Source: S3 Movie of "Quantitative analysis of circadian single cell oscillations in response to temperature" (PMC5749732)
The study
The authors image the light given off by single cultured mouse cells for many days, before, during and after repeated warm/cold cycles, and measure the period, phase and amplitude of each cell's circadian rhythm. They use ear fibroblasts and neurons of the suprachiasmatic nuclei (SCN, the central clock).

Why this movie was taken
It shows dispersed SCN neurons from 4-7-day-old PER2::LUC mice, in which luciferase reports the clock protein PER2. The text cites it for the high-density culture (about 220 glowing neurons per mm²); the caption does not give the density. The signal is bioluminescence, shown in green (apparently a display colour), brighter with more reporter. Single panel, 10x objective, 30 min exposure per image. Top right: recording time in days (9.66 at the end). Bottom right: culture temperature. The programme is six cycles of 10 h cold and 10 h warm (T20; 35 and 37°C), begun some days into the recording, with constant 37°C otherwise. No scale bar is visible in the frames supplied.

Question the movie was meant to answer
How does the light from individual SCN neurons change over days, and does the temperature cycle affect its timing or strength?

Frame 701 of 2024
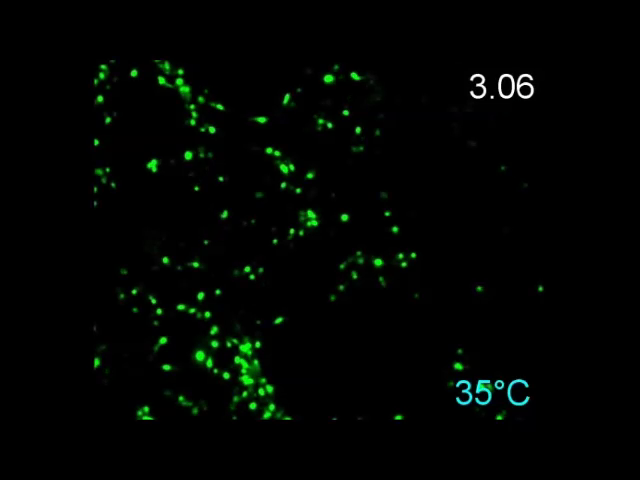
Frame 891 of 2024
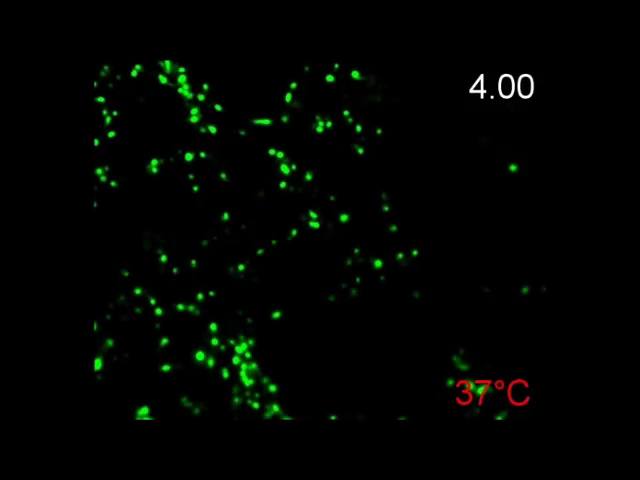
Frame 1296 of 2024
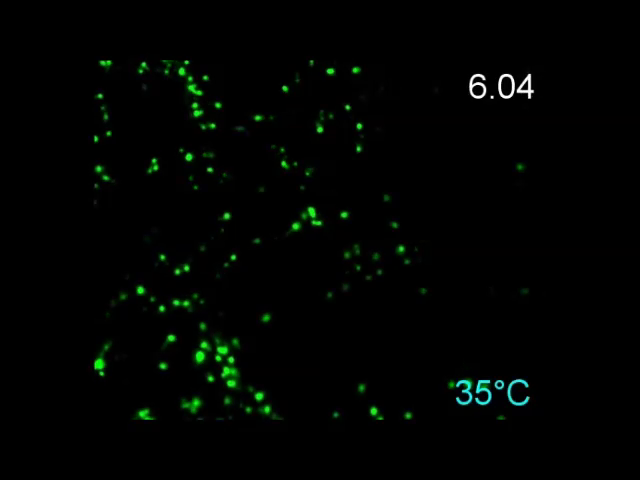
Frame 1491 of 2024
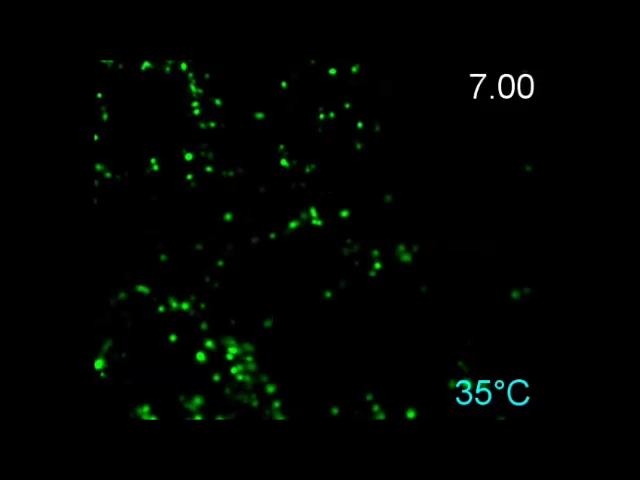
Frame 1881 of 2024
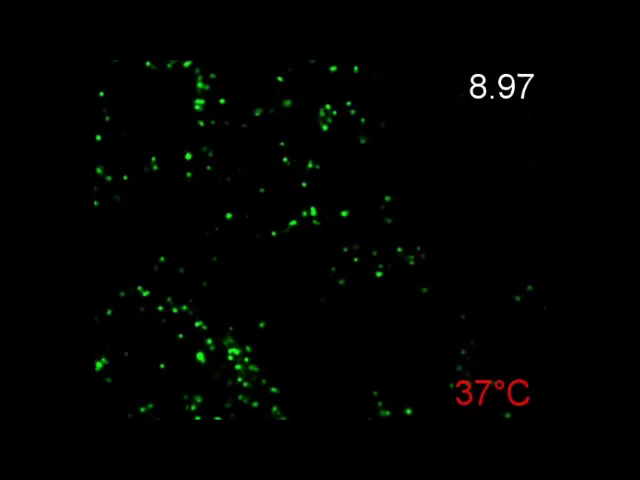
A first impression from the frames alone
A phase order across the culture outlasts the temperature programme. The gap-border neurons are still lit when most others have faded, before the programme (days 1.38, 2.48), during it (3.32, 5.24, 6.36) and after it (9.11, 9.39). The notes put the lag at 2-4 h. The left-edge neurons lead in the last cycles (notes 9 and 10). Independent neurons with scattered periods should lose such an order over nine cycles, so a stable neighbourhood offset is inferred to need local coupling or a shared local influence. The intact SCN is known to show ordered PER2 phase waves; a dispersed culture rebuilding one would be notable. Alternatives are similar periods in a few cells, uneven cell density, or a temperature or medium gradient across the dish.

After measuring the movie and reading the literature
One late-glowing patch, no wave across the dish
In a nine-day movie of separated brain-clock neurons, the light from one small patch peaks one to three hours late in all nine cycles, but neighbouring cells are no more alike in timing than distant ones, so the claimed phase order across the culture was not found.

Dispersed SCN neurons lose the anatomy that gives the intact nucleus its daily wave of PER2. The first reader saw one group, beside a cell-poor gap, still glowing when the rest had dimmed, and inferred a lasting phase order across the dish. One dish and no coupling block are available, so mechanism cannot be tested.

The late patch is there as light: it peaks 0.9-3.2 h after the field in 9 of 9 cycles, and it holds extra light at all seven cited frames tested, although 16-35 other windows hold more. As cells it is weaker. Of 16 tracked neurons 12 are late, against 77 of 151 elsewhere, but cycle by cycle the count is near that of the rest until cycles 8-9. The mean lag is positive in all nine cycles, yet gone in the 8 most cleanly isolated tracks. The companion claim, that the left edge leads, fails in tracked cells (-0.2 h, p=0.82).

The wider claim fails. If the culture had rebuilt a phase order, neighbours should be more alike than distant cells. Among 167 neurons similarity does not depend on distance, nor in strict tracks or tiles. A planted 3 h gradient is always found, but order under about 2 h could escape.

Why is one patch always late? Each neuron keeps its offset from one cycle to the next, fading over about a week, so the mean of some 15 cells stays early or late for days without any local influence. Random sets of cells do so with one sign through nine cycles 13.5% of the time, and neighbour patches keep their lag no better than shuffled cells. After allowing for its selection the patch is unremarkable among all cells (p=0.905). Three results speak the other way: a post hoc subset reaches p=0.026, so large a smallest lag occurs in 2.75% of random sets, and patch cells are unusually tight in cycles 8 and 9 (p=0.023, 0.010, uncorrected). A small local effect remains possible.

The source paper reports global clustering (Fig 4), in agreement, and plots no positions. The nearest paper opened finds that neurons sharing a microisland drift apart; the phase waves I found described are in tissue.

Seen: a late patch, no culture-wide order above about 2 h, fading memory. Inferred: chance. Untested: cause, and repetition in another SCN dish.

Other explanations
Local coupling or shared influence in that one patch, about 12%. For: light late in 9 of 9 cycles; tighter in cycles 8-9; median relative period equal to the rest (-0.46 against -0.41 h per cycle), so the lag is not drift of a slow group; neighbours' periods weakly alike under 40 px (r 0.10, z 1.78, 100 cells). Against: no extra tightness in cycles 1-7 (p 0.41-0.92); periods within the patch run from -4.6 to +0.5 h per cycle; lag lost in the 8 isolated tracks.

Few bright or crowded cells, or track mixing, make the patch look late: about 8%. For: lag depends on track choice; bright cells are clipped to rings. Against: light, tracked somata and untracked peaks all give a positive lag in nine cycles.

Culture-wide wave or gradient, about 3%. Against: no distance dependence. Power: planted left-right gradient of 3 h SD found 100%, 2 h 63%, 1 h 8%; 40-px patchwork of 4 h 93%, 3 h 68%, 2 h 33%, 1 h 13%. Order under about 2 h is not excluded.

Temperature or medium gradient, about 2%. The lag is already present before the programme (+1.2 and +0.9 h in light), so cycling is not needed; a constant gradient is untested.

Cell density: not supported (rho 0.04, p=0.64).

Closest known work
Nearest: PMC6892917 (opened, passages). Dispersed SCN neurons sharing a microisland drift apart (26.2 and 23.2 h; 26.7 and 22.8 h). Same: nearness does not give phase agreement. Differs: two or three cells per island. Left as new: only a null map of phase against position for 167 neurons in one dense dish.
PMC5749732 (source, opened): same dish, global clustering, no positions.
PMC5562299 (opened, passages): PER2::LUC in dispersed cells and slices; slice phases are ordered and stable for 3-7 d; passages seen give no dispersed-cell phase map.
PMC4759822 (opened, passages): phase waves in cultured early postnatal SCN, reshaped by temperature shocks; tissue with a dorsal-ventral axis.
PMC3510091 (opened, passages): explants resynchronise in spatial waves after TTX; tissue.
PMC3017566 (opened, passages): regional phase differences in SCN slices, largely kept for three cycles; tissue.
Seven searches gave no paper mapping phase against position in dense dispersed SCN culture; absence from this search is not proof.

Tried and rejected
(1) Untracked peak events: no consistent order; two bins of 72 above z 2. (2) Left-edge lead: absent in tracked cells; a slight lead in light in cycles 6-9 only. (3) 40 and 60 px tiles: no neighbour similarity. Adjacent-cycle maps correlate 0.46-0.88 except 0.19 (40 px, cycles 4-5) and -0.07 (60 px, cycles 6-7); cycle 1 against 9 is 0.30 and -0.36. (4) Neighbour periods: weak, z 1.78. (5) Density: none. (6) Fibroblast controls: no order, poor detections. (7) Strict tracks: no order, patch lag not significant. (8) Early-to-late patch test at 8 cells failed to compute a shuffled range. Track identity was not checked by hand beyond 12 plotted traces; about half of the cells were followed for 6 or more cycles (88 of 173).

